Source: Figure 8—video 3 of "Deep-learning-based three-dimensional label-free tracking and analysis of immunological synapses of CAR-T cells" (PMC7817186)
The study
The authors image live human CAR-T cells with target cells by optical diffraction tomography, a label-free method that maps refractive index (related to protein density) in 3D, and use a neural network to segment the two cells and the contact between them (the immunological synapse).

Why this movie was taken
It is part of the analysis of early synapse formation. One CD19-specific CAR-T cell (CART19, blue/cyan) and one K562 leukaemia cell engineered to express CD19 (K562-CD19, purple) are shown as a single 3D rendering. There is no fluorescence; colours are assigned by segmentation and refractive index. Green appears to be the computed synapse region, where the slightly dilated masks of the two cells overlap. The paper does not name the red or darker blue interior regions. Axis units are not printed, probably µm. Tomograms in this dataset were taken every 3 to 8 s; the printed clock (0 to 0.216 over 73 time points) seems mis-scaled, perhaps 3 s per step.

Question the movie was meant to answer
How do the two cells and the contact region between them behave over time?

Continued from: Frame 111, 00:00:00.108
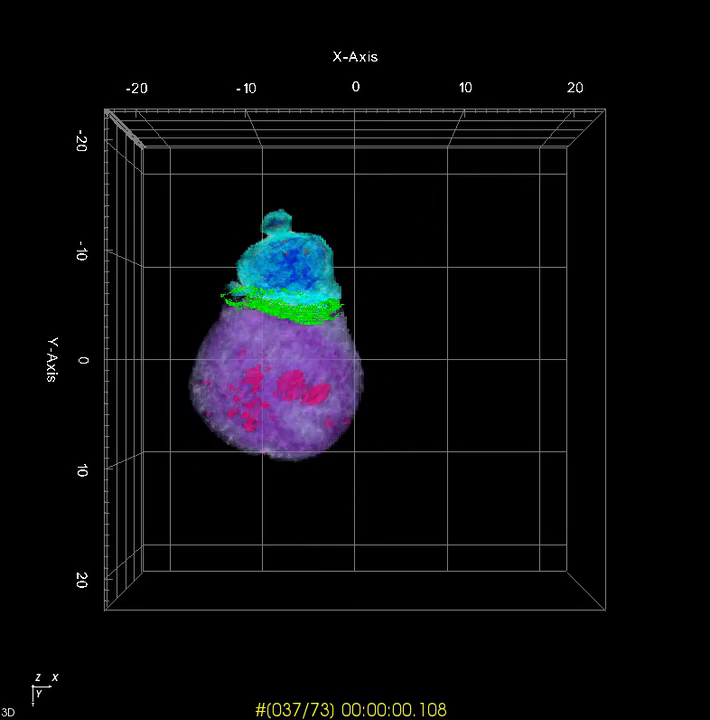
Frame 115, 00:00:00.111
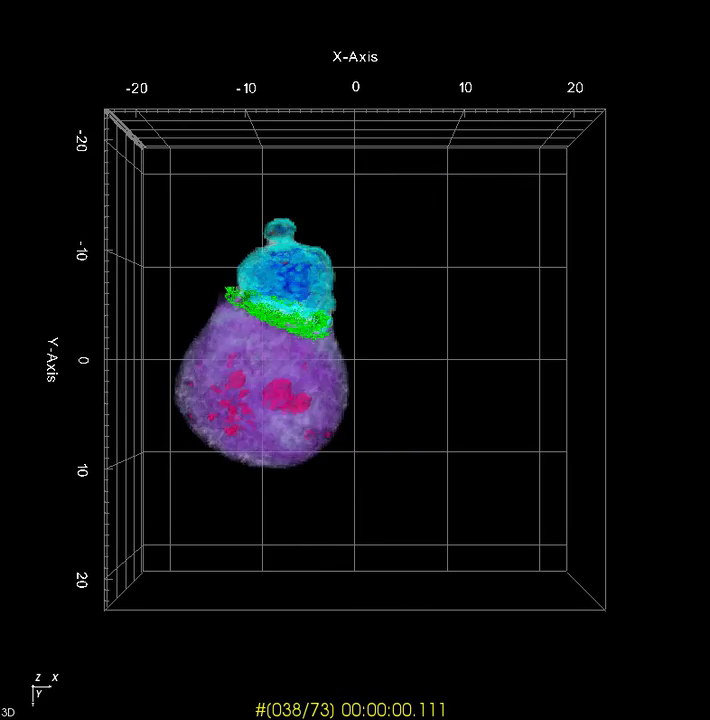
The T cell is seating its face more evenly, bringing its previously open edge against the target. The small lobe there is no longer distinct and the gap has almost closed, while the facing K562 shoulder rises by about 1 µm and that flank straightens into a cone. The lobe probably attached and pulled the target surface up, although turning could also hide it behind the contact. The computed synapse stays near 10.5 to 11 µm, so the T cell is improving apposition without spreading wider.

The contact tilts by about 10° more. The K562 dense bodies turn in the same direction by about 5°, and the knob and T-cell body lean with them. Much of the K562 cell's sideways shift, over 1 µm, therefore fits the pair pivoting as a unit, which supports mechanical coupling. The rest is probably local deformation: the lip side sinks as the other shoulder rises. The two largest K562 bodies also draw closer in this view, so some out-of-plane turning remains likely.

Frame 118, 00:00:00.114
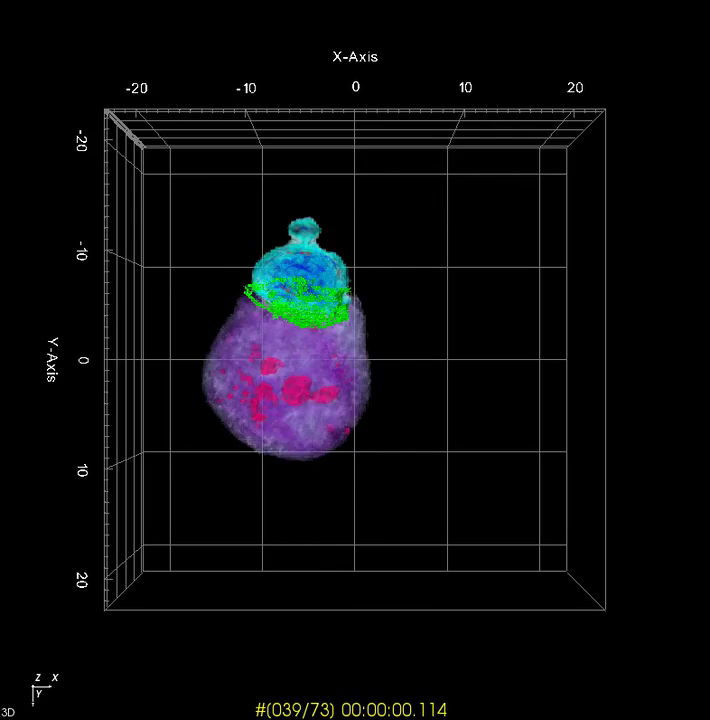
The T cell and its target are turning together out of the viewing plane, exposing the contact more nearly face-on while keeping it intact. In one step, about 3 s if the clock estimate holds, the computed synapse stays near 11 µm long, but its visible depth grows from roughly 2.5 to over 4 µm and it opens into a loop across the T cell. That is too abrupt for spreading. The K562 dense bodies move by different amounts and the two largest separate, as objects at different depths would during rotation. The knob and K562 cell shift sideways over 2 µm, probably carried by flow or drift as one attached pair.

The oblique view shows that the contact extends well in depth, so the earlier lengths missed one dimension. Its sparse middle could be a rim-like contact, but patchy mask overlap or the T cell's own rendering could look the same.

The K562 shoulder now rises beyond the lip side, suggesting that the T cell sits partly in front of a curved target. This makes my previous account of local sinking and rising less certain, since turning could explain much of it.

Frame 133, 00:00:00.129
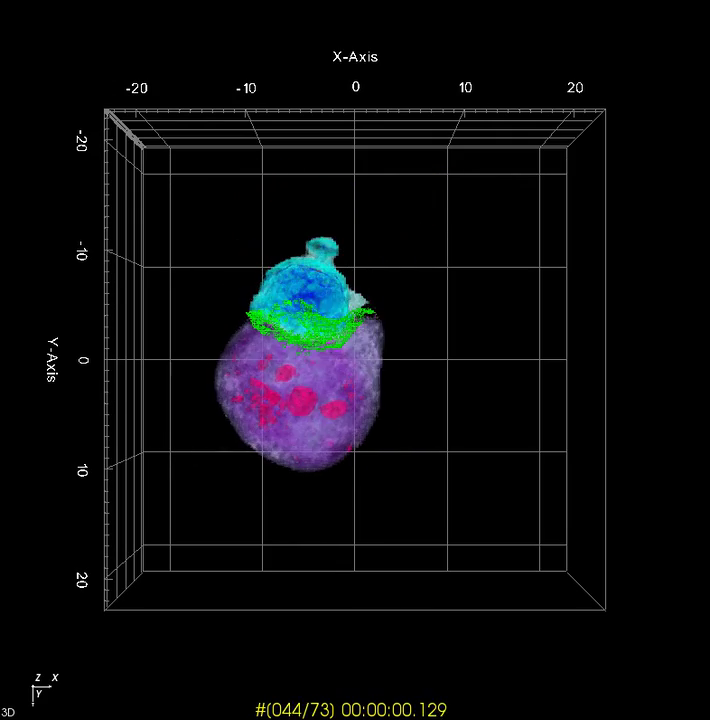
The T cell is extending its contact again, this time over the target shoulder on the side toward which its knob now leans. The computed synapse lengthens from roughly 10.5 to almost 13 µm, nearly all within about 6 s (if steps are 3 s), then holds. A thin, pale sheet appears above the new end in the second step and persists, varying slightly in size. It is probably an actin-rich lamella low in dense contents, although turning could have brought an existing edge into view.

The new end lifts, leaving the synapse curved around the T cell's rounded face, while the K562 bodies turn the opposite way by several degrees. Rigid pivoting alone therefore cannot explain the change; local spreading fits better. The loop is less open, so the more face-on view was partly temporary.

The T cell moves about 1 µm closer to the K562 cell's far side, perhaps indenting it or turning in front of it. The knob shifts sideways by nearly 2 µm without nearing the contact, so rear contraction isn't evident.

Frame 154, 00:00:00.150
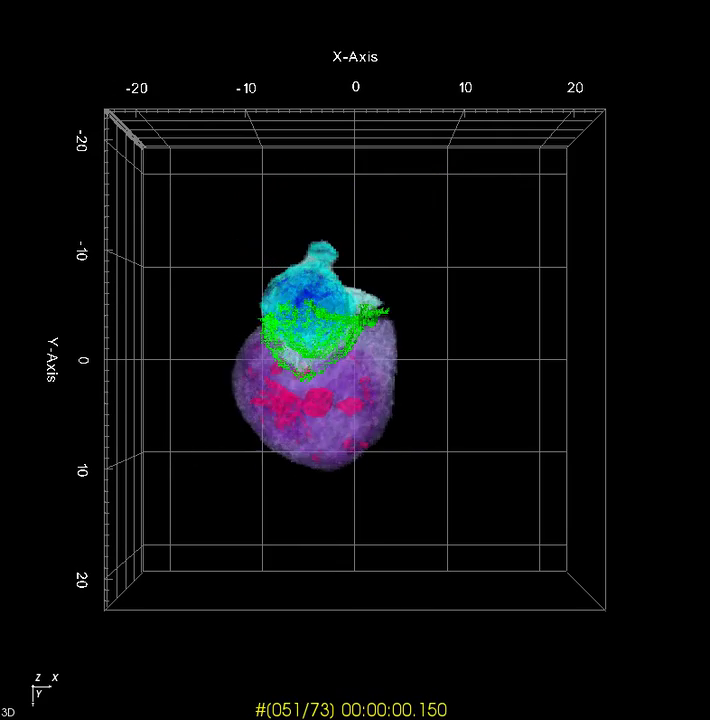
The T cell appears to be spreading over the face of its target, in a burst after about 12 s of little net change (if steps are 3 s). In roughly 9 s the computed synapse deepens from about 4.5 to 7.5 µm while its length stays near 12 to 13 µm, so the contact grows mainly in the direction earlier lengths missed. A pale, low-density margin leads this front, and the pale shoulder sheet grows from about 1.5 to 3.5 µm, mostly in the last step. Both could be thin actin-rich lamellae advancing ahead of denser cytoplasm. But the T cell here lies over its target, where the boundary between two low-density edges is hardest to assign, so the masks may be trading some of this material.

Turning probably exposes some of the extra depth, since small K562 bodies appear or brighten. Even so, the larger bodies largely keep their arrangement while the T-cell front moves over 2 µm toward them and covers the one nearest the contact, which favours some real advance.

The K562 cell shifts sideways by about 1.5 µm while the knob barely moves. The T-cell body narrows slightly and elongates, so it is probably stretching forward without drawing in its rear.

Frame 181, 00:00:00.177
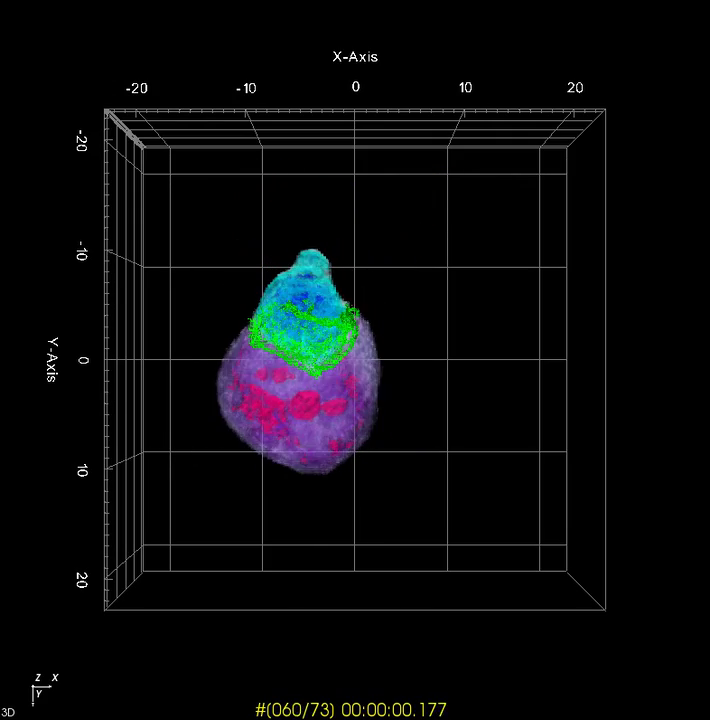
The T cell's contact makes a brief excursion over the target, then settles back under a compact, broad-based cone. For the first 9 s or so (if steps are 3 s), its front reaches about 1 µm further in a narrow finger, while the pale sheet vanishes and the K562 shoulder rises about 3 µm into the space it had occupied. In the next step the shoulder sinks, the front falls back by about 1.5 µm, uncovering small K562 bodies, and part of the sheet returns. Sheet and shoulder keep varying in opposite directions until the sheet is almost gone, so the segmentation was probably passing one low-density region back and forth between the cells. Real lamellae may have retracted as well. The computed synapse shortens from roughly 12.5 to 10.5 µm and keeps about 7 µm of depth, so only the broad contact persists.

The largest K562 bodies keep their arrangement, so turning alone does not explain the excursion.

The knob moves just under 1 µm nearer the target as its neck broadens into the body. Rear contraction could do this, but a slight tipping of the pair would look the same. The K562 cell and the contact swing sideways by over 1 µm and then further back the other way, as attached or drifting cells would.

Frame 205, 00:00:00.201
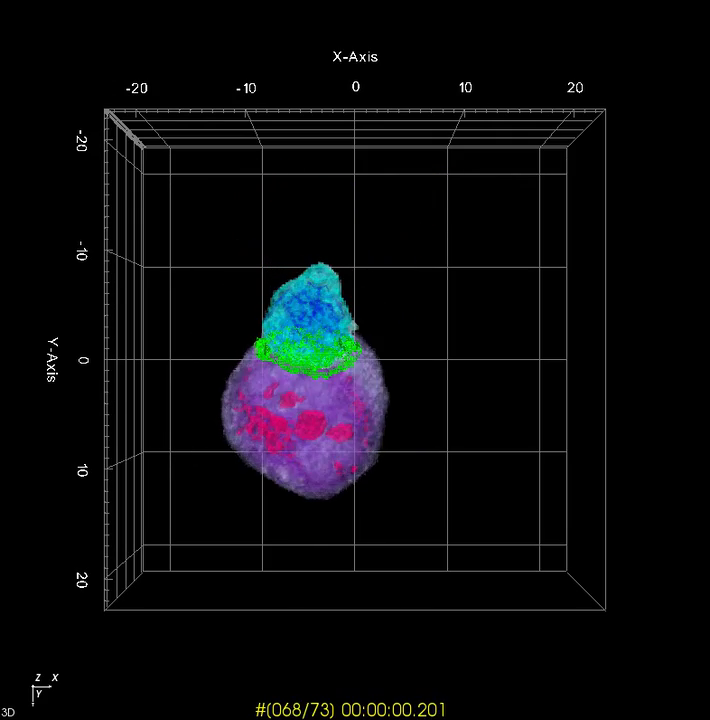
The T cell is keeping a stable contact while the pair probably turns back toward side view. Over about 24 s (if steps are 3 s), the computed synapse stays near 10 µm long, but its visible depth falls from roughly 7 to 4 µm, mostly in the last 9 s or so, and its open loop flattens into a compact band. The pair also looks about 1 µm longer overall, and the K562 dense bodies turn by about 10° and change spacing. Retraction of the T cell's front could contribute: its narrow finger rounds off early, before most of the turning. If turning hides this much depth, it may also have exposed part of the earlier deepening, which weakens the case for a large real advance.

The knob blends into a conical body, but its distance from the large K562 bodies grows by about 0.7 µm, undoing its recent approach. That fits tipping of the pair better than rear contraction. The pale sheet only flickers back weakly. As both cells move 1 to 2 µm together without the contact breaking, adhesion probably holds even though lamellar probing, if that is what the sheet showed, has mostly subsided.

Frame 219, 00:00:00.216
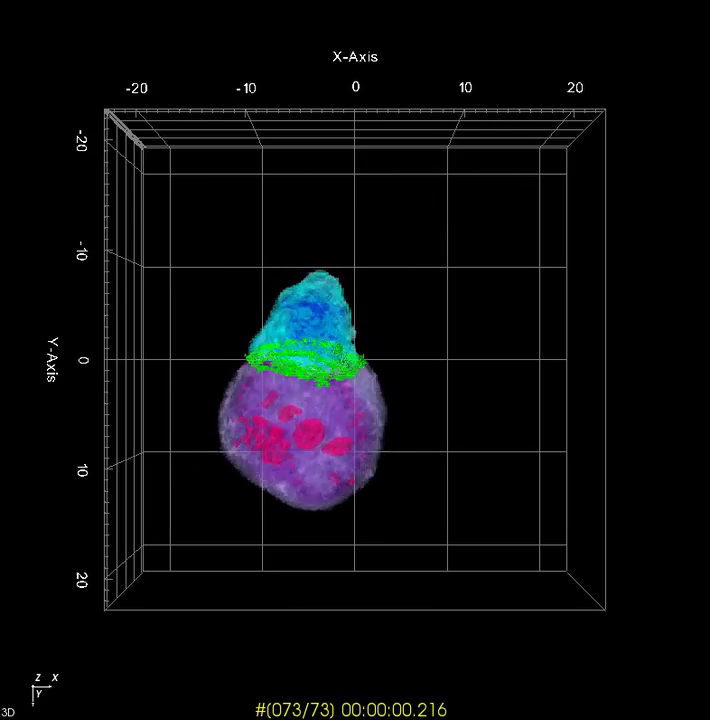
The T cell is broadening its base again, so it ends the movie still adjusting its contact. Over about 15 s (if steps are 3 s), the computed synapse lengthens gradually from roughly 10 to 11 µm. The flank away from the knob's lean flares about 1 µm along the target and straightens. This edge probably spreads by actin-driven protrusion, and cytoplasm keeps it thick, unlike the earlier pale sheet.

The contact's visible depth falls slightly. Lines joining the K562 dense bodies turn by up to 10° in opposite senses, so the cell is turning out of the viewing plane and not simply pivoting within it. The pair is therefore probably still rotating toward side view, which could expose part of the widened flank. The T cell's length barely changes, giving no clear sign of rear contraction.

Both cells travel about 1 µm along the contact axis without separating, as an attached pair would. The K562 cell shows no obvious blebbing or collapse. The movie therefore supports a lasting, mechanically coupled contact, but not lytic-granule release or killing.

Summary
A CAR-T cell finds CD19 with its engineered receptor, and in other studies this binding triggers actin-driven spreading over the target and delivery of lytic granules. Here only shape and density are visible; the seconds assume 3 s per step.

The T cell began polarised, with a bulky rear knob and a contact about 2 µm long. The contact reached about 6 µm by 0.015 (15 s), then fell to just over 3 µm at 0.027 as the T cell thinned to a stalk and its rear knob lost more than half of its outline area. The T cell thickened that stalk into a foot, and the contact lengthened to about 8 µm by 0.054–0.063. After a pause, a second burst took it to about 11 µm by 0.099. It briefly measured almost 13 µm (0.129) with a pale sheet at its edge, then fell back.

By 0.216 (216 s) the T cell was a broad-based cone, what remained of its knob blended into the body, on a contact about 11 µm long. The K562 cell deformed locally but showed no obvious blebbing or collapse.

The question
The movie answers the question partly. The T cell first makes a partly reversible contact (0.000–0.033), then broadens it in bursts separated by pauses (0.039–0.099), and finally maintains it with modest adjustments while the pair moves and turns (0.114–0.216). It changes from a polarised crawler into a cone seated on its target, whereas the K562 cell stays rounded apart from local peaks and shoulders.

Frames 0.000, 0.033, 0.063 and 0.216 show the lengthening clearly. Contact area is less certain: the K562 dense bodies show out-of-plane turning from about 0.045, abruptly at 0.063 and 0.114, and turning exposes or hides depth. The computed overlap shows proximity, not sealing, and the movie cannot show signalling, granule release or killing. It is also too short for killing: in the paper's companion movie of the same cell types, blebbing began about 9 min after contact. In the CD19-negative companion, no synapse region is drawn and the T cell moves away.

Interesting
1. The T cell nearly lost its contact, then rebuilt it through a stalk (0.021–0.039). A few surviving bonds may hold a site for renewed spreading. I am fairly confident of the shape change, less so of the cause. Imaging F-actin and calcium, with Arp2/3 inhibition or CD19-negative targets, would test whether receptor signalling drives the recovery.

2. The K562 surface rose locally toward the T cell (peak at 0.027, shoulders at 0.099–0.111). The T cell may be pulling on its target; force from killer cells can raise target membrane tension and help perforin form pores (PMC10585106). Confidence is fairly low, since K562 cells push out projections unprompted, and turning or misplaced mask boundaries could mimic the shoulders: near 0.156 a shoulder rose just where a pale T-cell sheet had been. Target-membrane labelling and tension probes, with myosin inhibition, would help.

3. The rear knob emptied early, then its remnant lasted until it blended into the cone. Its outline fell to about 40% of its area by 0.033, mostly at 0.015–0.027, just as the first contact failed. It may be a uropod whose contents feed the body; T-cell receptor activation makes T cells lose the uropod (PMC2928276). Confidence is good for the early shrinkage and low for the late blending, because viewing angle also changed. Uropod markers such as ERM proteins or CD44, with 3D volume measurements of knob and body, would test this.

